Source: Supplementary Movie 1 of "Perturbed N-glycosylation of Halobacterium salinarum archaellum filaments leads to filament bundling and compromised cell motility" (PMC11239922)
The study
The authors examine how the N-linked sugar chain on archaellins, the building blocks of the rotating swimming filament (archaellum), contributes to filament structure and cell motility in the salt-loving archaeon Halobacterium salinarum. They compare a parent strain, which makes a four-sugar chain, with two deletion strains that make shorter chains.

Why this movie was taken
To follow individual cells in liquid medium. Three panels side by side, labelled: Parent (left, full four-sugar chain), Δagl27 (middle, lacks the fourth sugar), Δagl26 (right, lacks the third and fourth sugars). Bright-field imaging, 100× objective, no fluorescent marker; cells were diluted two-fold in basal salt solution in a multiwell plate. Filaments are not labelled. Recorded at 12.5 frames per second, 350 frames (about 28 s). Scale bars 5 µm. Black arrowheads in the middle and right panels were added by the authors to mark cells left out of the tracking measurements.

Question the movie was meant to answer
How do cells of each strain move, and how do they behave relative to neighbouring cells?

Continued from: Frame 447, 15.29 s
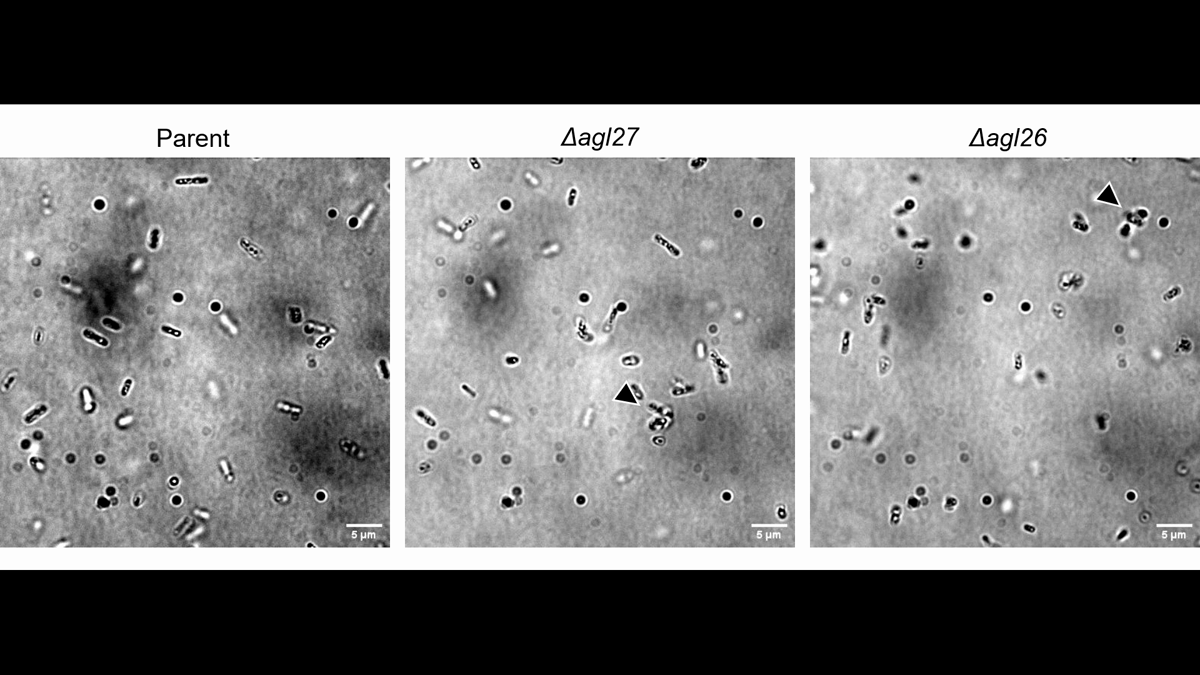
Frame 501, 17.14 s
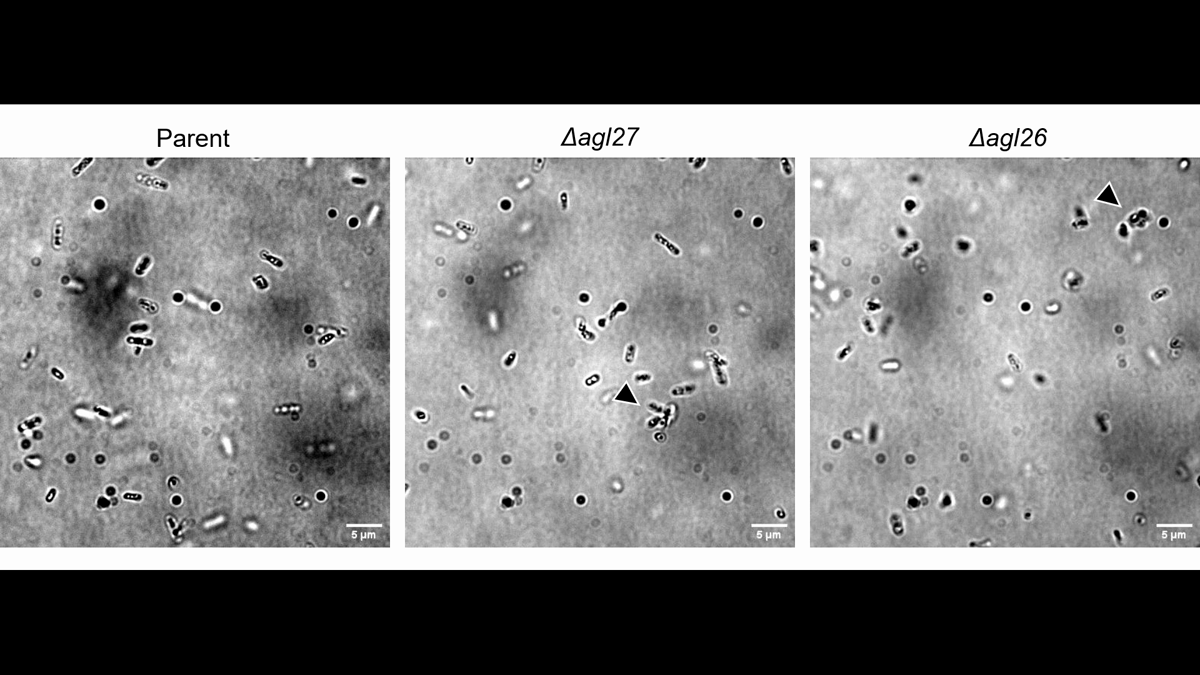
Parent cells swim past and alongside one another, each under its own thrust. The two parallel rods turn together, but the lower one covers about 6 µm to the upper's 4 µm and slides level with it, which argues against a rigid link, though a loose coupling could slip this way. A smaller rod swims lengthwise about 5.5 µm, meets the lower one in a T by 16.8 s, then is partly hidden beneath it, so they are probably crossing at different depths. The newly folded pair swings open to nearly end to end, one member coming into focus as it turns. One fold and one opening with the ends kept together fit a flexible attachment, but two cells drifting at different depths could look the same. The rod that had parted from the old V now lies just beyond the far end of this pair.

In Δagl27, two crossed rods separate within about a second and one moves roughly 5 µm away, while two other rods cover 5-6 µm, about 3 µm/s. The arrowed group and bent pair persist, so cohesion is selective rather than universal.

Most Δagl26 cells still tilt or shift only 1-2 µm. The core of their arrowed group draws tighter without losing members, consistent with flexible connections.

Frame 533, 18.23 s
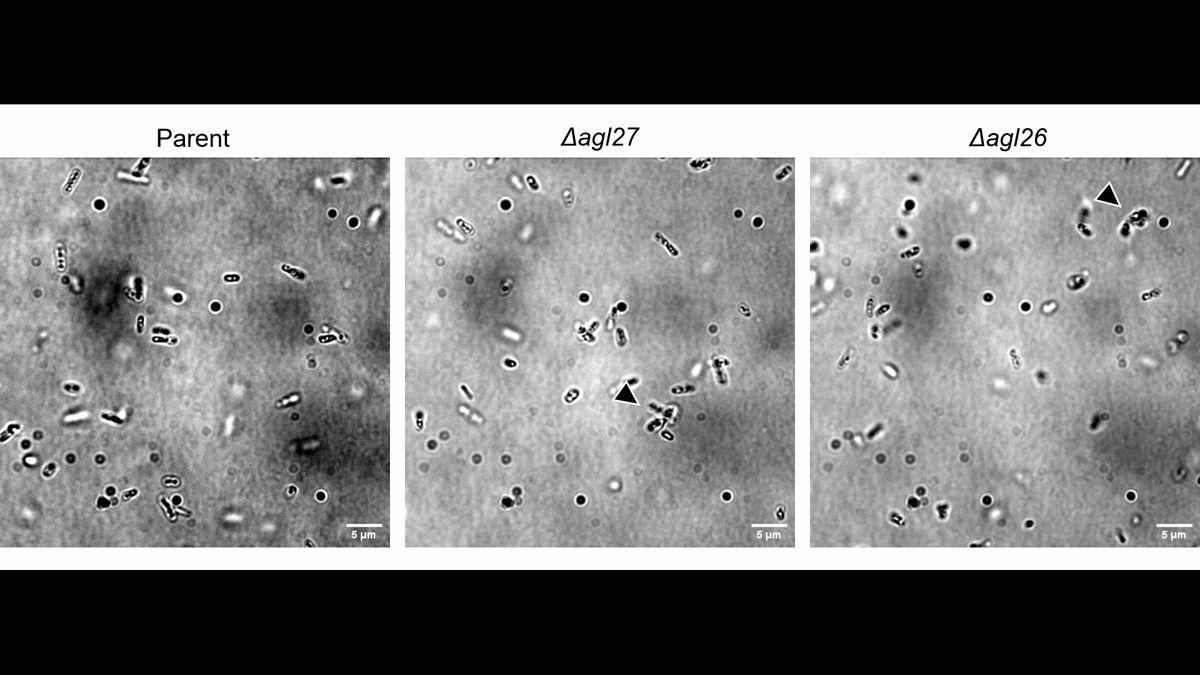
Parent cells keep converting archaellar rotation into travel that carries them past one another. The small rod that slipped beneath the parallel pair emerges on the far side after about 3.5 µm, roughly 3 µm/s, confirming a crossing at different depths. The pair itself travels about 3 µm, still side by side, so loose coupling stays plausible alongside parallel swimming. A squarish cell covers about 4 µm, presenting a rod-like outline by the end, as a turning irregular body would. Just above the pair, two rods converge and overlap. The pair that had folded and reopened now comes apart by 1-2 µm, so that hinge too was temporary, and its in-focus member meets the blurred rod at its other end.

In Δagl27, two isolated rods swim about 3.5 µm, while another moves nearly 3 µm to meet a thin rod beside the central cluster. The arrowed group and bent pair persist.

Most Δagl26 cells tilt within 1-2 µm. The arrowed group stays compact, while its neighbouring unarrowed pair stretches without clearly dispersing; a flexible link could permit this.

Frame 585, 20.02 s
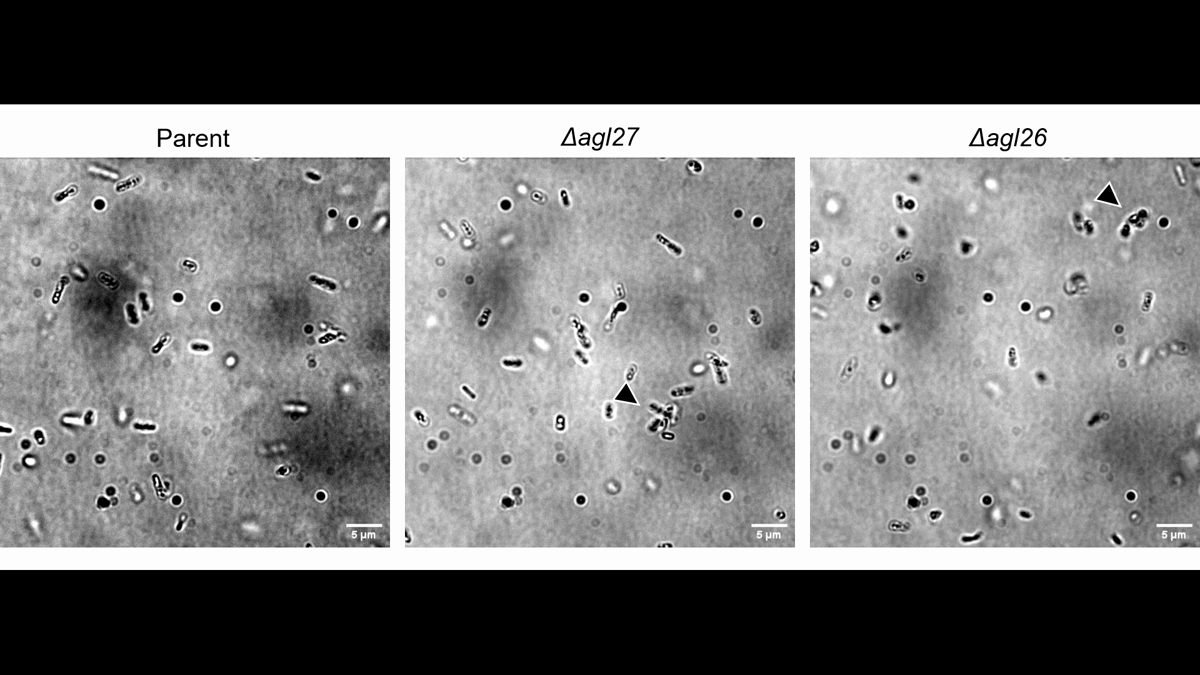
Parent cells again escape close contact because each keeps generating its own thrust. The parallel pair overlaps lengthwise, slides end to end by about 19.4 s, then separates: one rod has swum about 5 µm, near 3 µm/s, while its former partner swings to a new heading almost in place. The loose coupling I kept open is thus unlikely, and shared heading or a brief interaction now fits better. Just above, the overlapping rods also part, and one slides past a third rod head to tail without being caught. The squarish cell covers about 6 µm while its outline flips, consistent with a turning, irregular body under steady propulsion.

In Δagl27, two isolated rods travel about 4-5 µm, while the central cluster spreads into a looser arrangement and the arrowed group persists.

Most Δagl26 cells still tilt within about 1-2 µm. The unarrowed pair beside the arrowed group swings from end to end to more side by side without parting, as a flexible attachment would permit, though invisible filaments leave its nature unknown.

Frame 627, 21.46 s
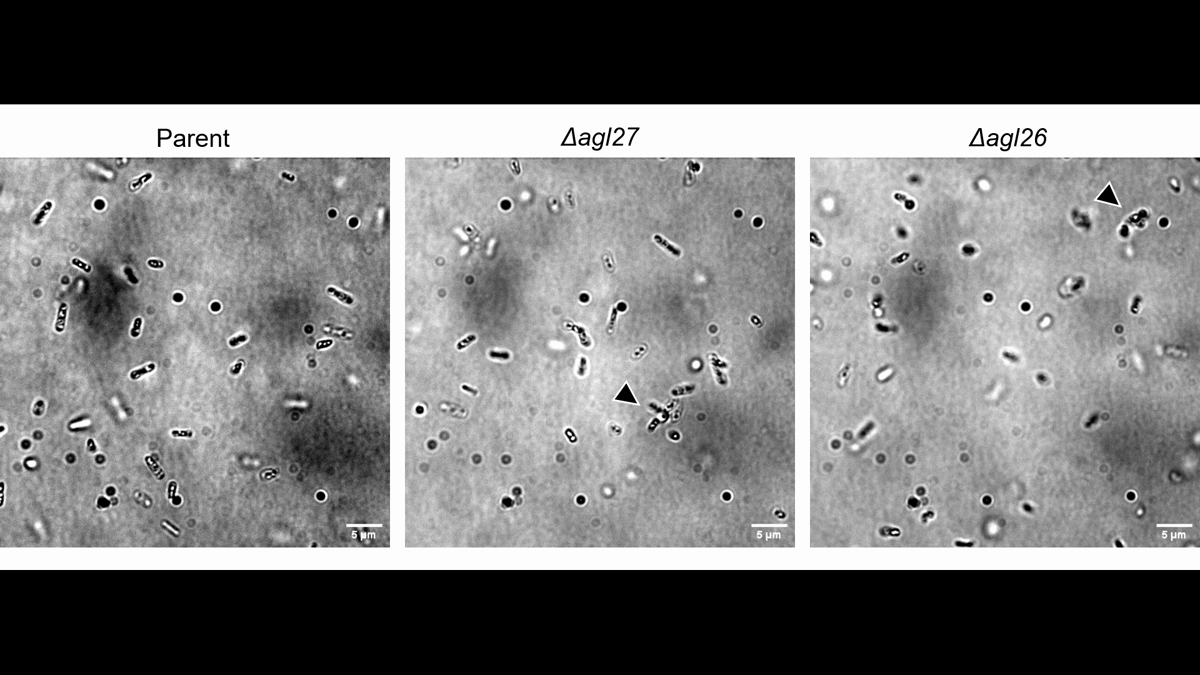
Parent cells still use their own thrust to undo contacts. Two rods lying side by side slide lengthwise in opposite directions, are end to end by about 20.5 s, and then part. One covers about 4 µm and the other about 2 µm, so any hold between their surfaces or filaments is weaker than their propulsion. A small cell overlapping a blurred rod also leaves, although different depths could explain that overlap. The squarish cell covers nearly 5 µm as its outline flips, and several other rods swim at about 3 µm/s on unrelated headings.

In Δagl27, a rod beside the thin rod above the central cluster swims about 4 µm away, another reversible association, while other free cells shift 2-4 µm. The bent pair and the core of the arrowed group stay put.

In Δagl26, the arrowed group holds, and its neighbouring pair folds into a more compact overlap without separating, as a flexible link would allow. Most singles tilt within about 2 µm, one turning from a sharp rod to a blurred outline almost in place.

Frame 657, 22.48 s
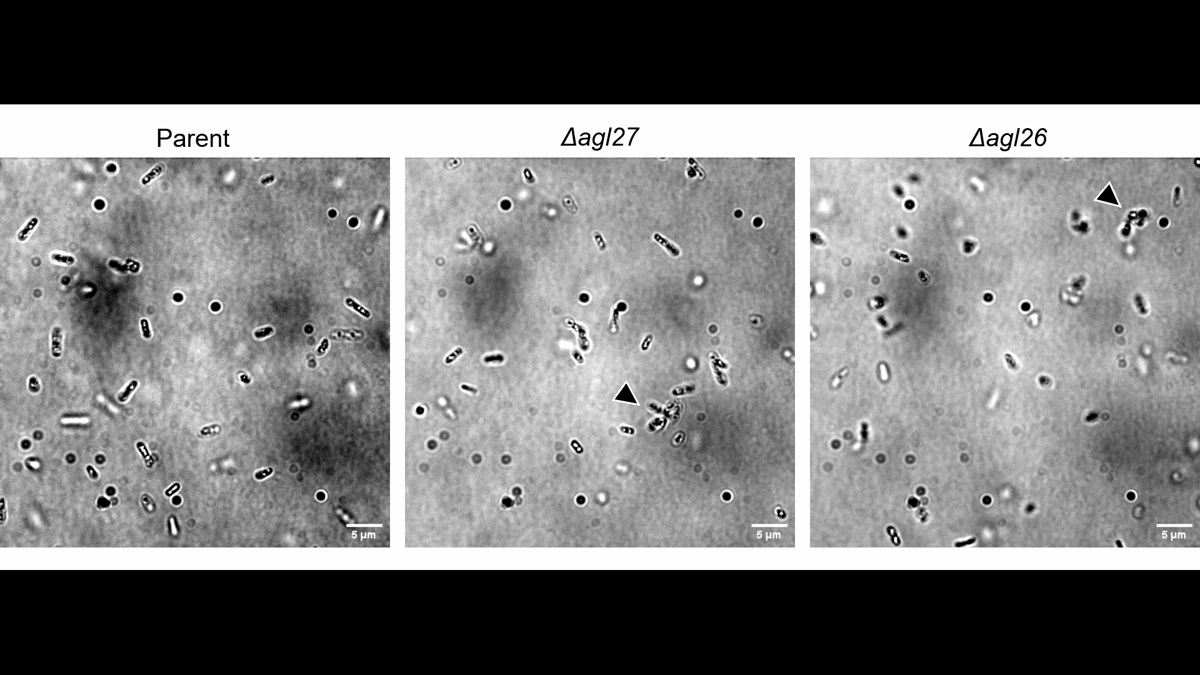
Parent cells keep swimming at about 3-4 µm/s, and their bodies wobble rapidly as they go. In the upper left of the field, a squarish short rod flips its outline repeatedly while travelling about 3 µm toward a darker rod. That rod also closes in, and by 22.5 s the two touch or overlap end to end; whether they part again will show if this is more than another passing encounter. Nearby, a short rod shrinks to a compact outline, swings crosswise and then lengthwise within about 0.7 s, with little net travel. Such fast reorientation may reflect motor torque, although Brownian tilting could contribute. Other rods cover 3-4 µm on separate headings.

In Δagl27, one isolated rod swims about 3 µm, but many cells shift 1-2 µm or less. The arrowed group and central cluster persist.

Most Δagl26 singles still turn or drift within about 1 µm. Their arrowed group rearranges without shedding members, and its folded neighbouring pair stays together, so both associations have outlasted most parental contacts.

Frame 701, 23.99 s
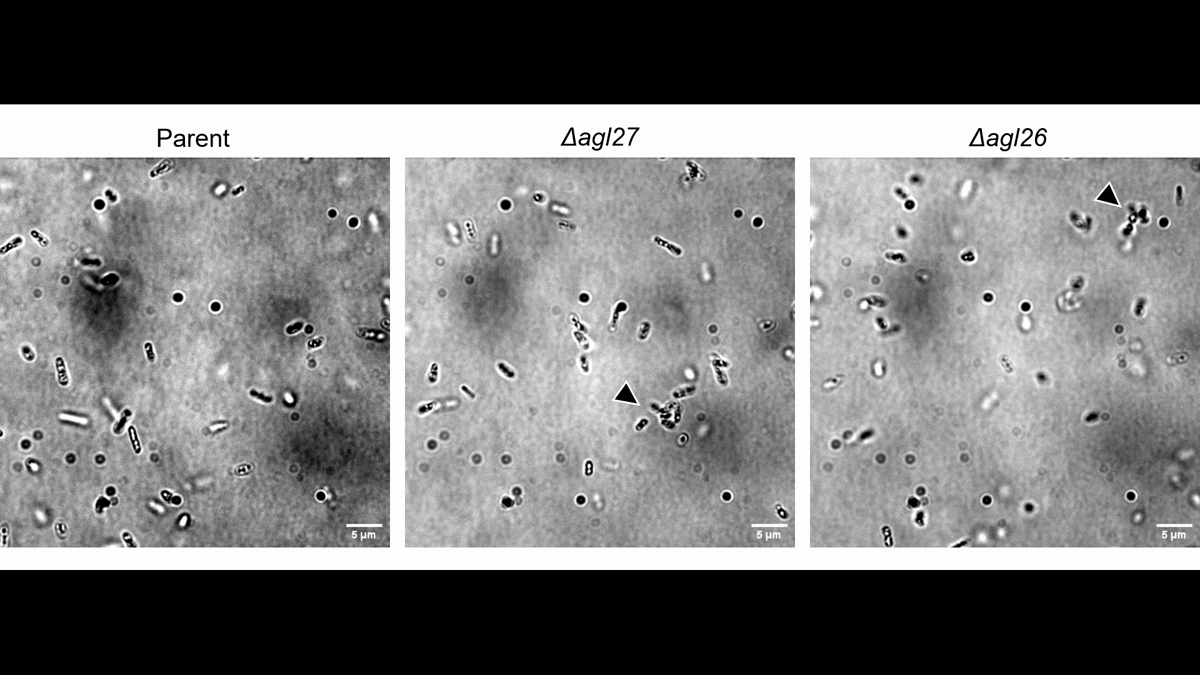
Parent cells again convert close contact into a passing encounter. The squarish rod and the darker rod that met at 22.5 s pivot around each other and show a clear gap about three quarters of a second later, ending with their centres a few micrometres apart, so propulsion outlasted any hold. Below them, one rod sweeps across a blurred, nearly stationary neighbour for about 4 µm, roughly 2.7 µm/s. It ends almost touching another rod that has moved up to meet it. A third covers about 3.5 µm while alternating between long and short outlines, as a body swinging in and out of the focal plane would. Yet one long, out-of-focus parent rod only rocks in place, so poor net travel also occurs with the full sugar chain.

In Δagl27, several isolated rods move about 3-4 µm while the arrowed group and central cluster persist, so free swimmers and stable groups still coexist.

Most Δagl26 cells tilt or drift within about 1 µm. The core of their arrowed group and its neighbouring pair hold together. The singles' displacements still grow only as the square root of time, as free diffusion would give, so missing or ineffective thrust explains most of them better than restraint.

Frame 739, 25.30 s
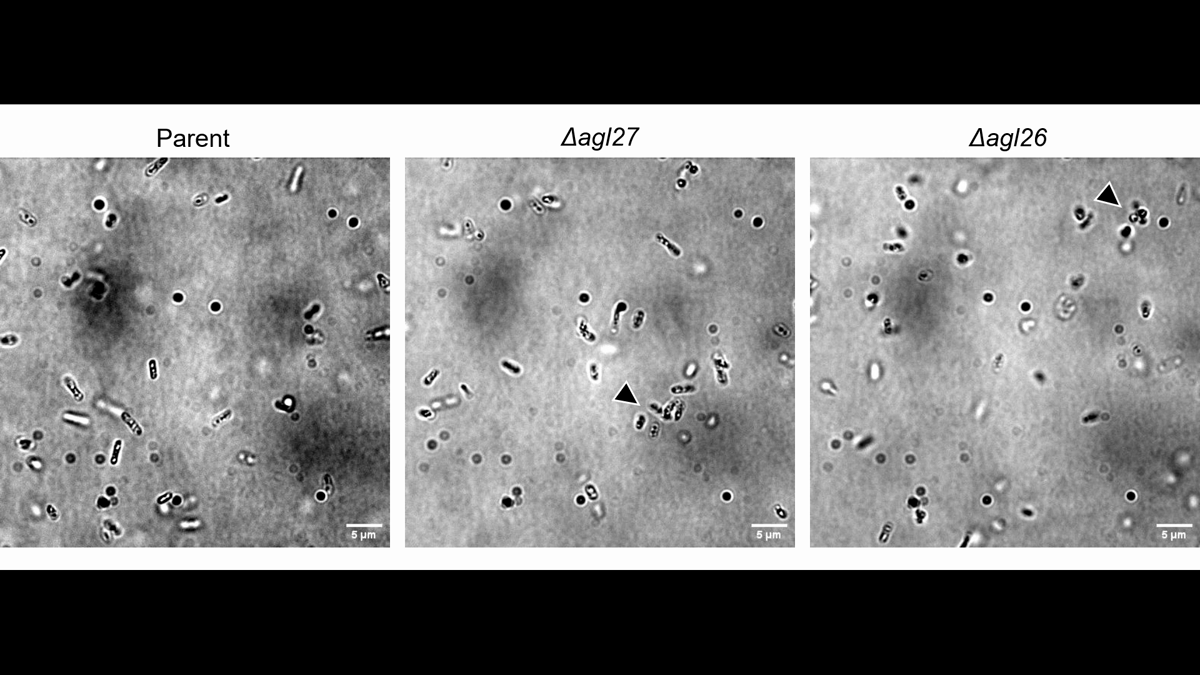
Parent cells again undo a near contact by swimming. The rod that had swept over the blurred cell and ended almost touching a neighbour slides past that neighbour and travels about 4.5 µm, near 3.4 µm/s, while the neighbour shifts about 2 µm the opposite way. The neighbour now lies end to end with the same blurred, almost stationary rod, but their different focal depths leave contact uncertain. Another parent rod advances about 3 µm as its axis swings repeatedly from side to side, as expected when archaellar rotation makes the body wobble. Elsewhere, a rod swims about 3 µm into a blurred cell and overlaps it. One bright, out-of-focus rod barely shifts.

In Δagl27, the arrowed group spreads into a looser arrangement without clearly dispersing, consistent with flexible links. A few free cells move 2-3 µm.

Most Δagl26 singles tilt or drift by about 1 µm, and the arrowed group and its neighbouring pair remain intact, so poor net travel and cohesion both persist.

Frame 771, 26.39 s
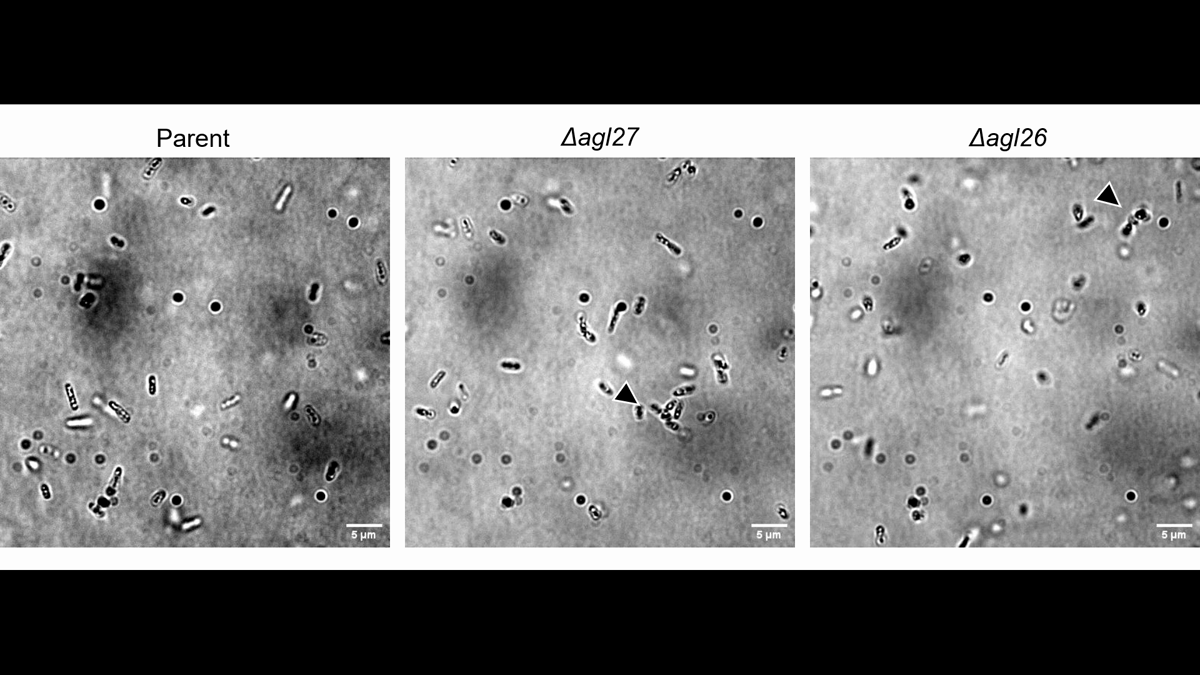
Parent cells are again leaving their encounters under their own thrust. The rod that overlapped a blurred cell separates, and the two lie roughly 3 µm apart. The rod that had lain end to end with a blurred, almost stationary neighbour slides about 2 µm back along it. This argues against a fixed joint and fits cells crossing at different depths. Another rod covers nearly 4 µm, about 3.4 µm/s, its axis swinging as it closes on a cell approaching from the opposite side. The squarish cell flips its outline within about 2 µm and is now crowded by two others, so turning does not guarantee travel.

In Δagl27, one rod swims nearly 3 µm away from its neighbours, and another moves a similar distance toward the arrowed group. The group draws closer together again, as flexible links would allow, and the bent pair persists.

Most Δagl26 singles still tilt within about 1 µm. Their arrowed group and its neighbouring pair hold together, so poor travel and cohesion continue.

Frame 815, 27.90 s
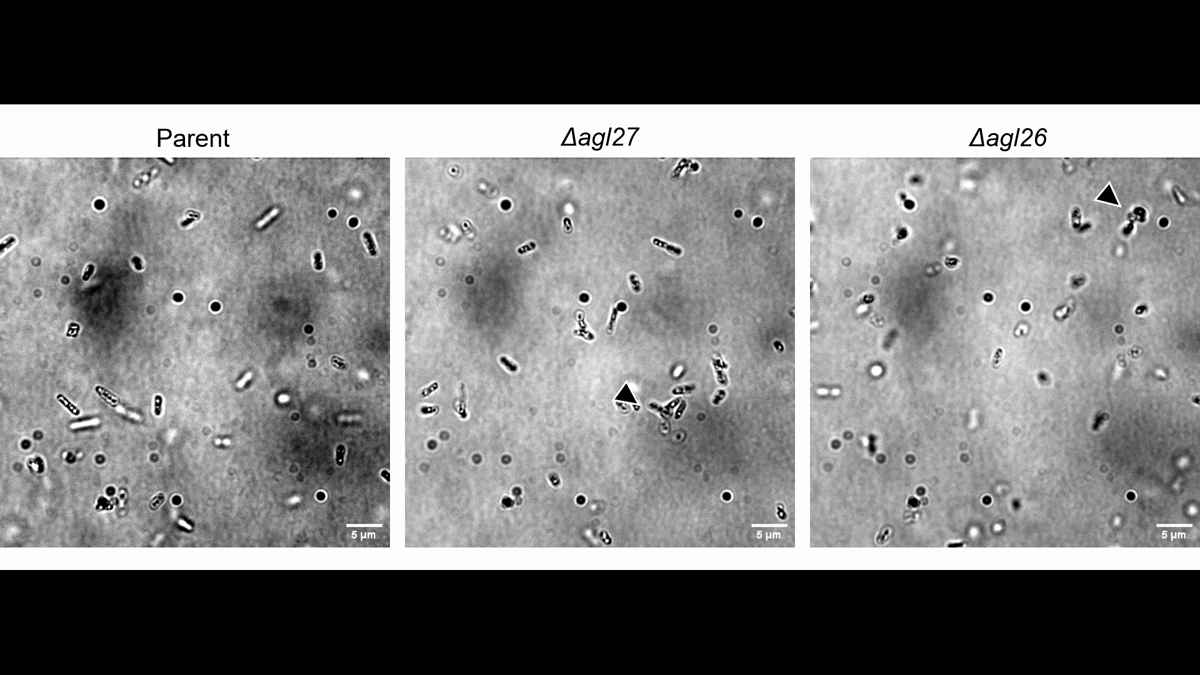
Parent cells end the movie as they began, driving themselves out of contacts at about 3 µm/s. The crowded squarish cell travels steadily for about 4.5 µm, flipping its outline, so its previous lack of travel was only a pause. The beaded rod and its blurred neighbour slide along each other until the neighbour emerges at the opposite end, as expected for cells passing at different depths. Two other cells converge and now overlap; the movie ends before showing whether they part.

In Δagl27, a few free rods cover 3-5 µm while others pivot nearly in place, and the bent pair and core of the arrowed group persist.

Most Δagl26 cells still tilt within 1-2 µm, and the core of their arrowed group and its neighbouring pair remain together. Over 28 s, shortening the sugar chain therefore accompanies poorer swimming and longer-lasting associations, more strongly for travel in Δagl26. Most Δagl26 singles spread no faster than free diffusion allows and keep no heading, which points to missing or ineffective thrust rather than sticking to the glass. Altered archaella could explain both effects, but the unseen filaments leave the cause of the lost thrust, and the choice between entanglement and surface adhesion in the groups, unresolved.

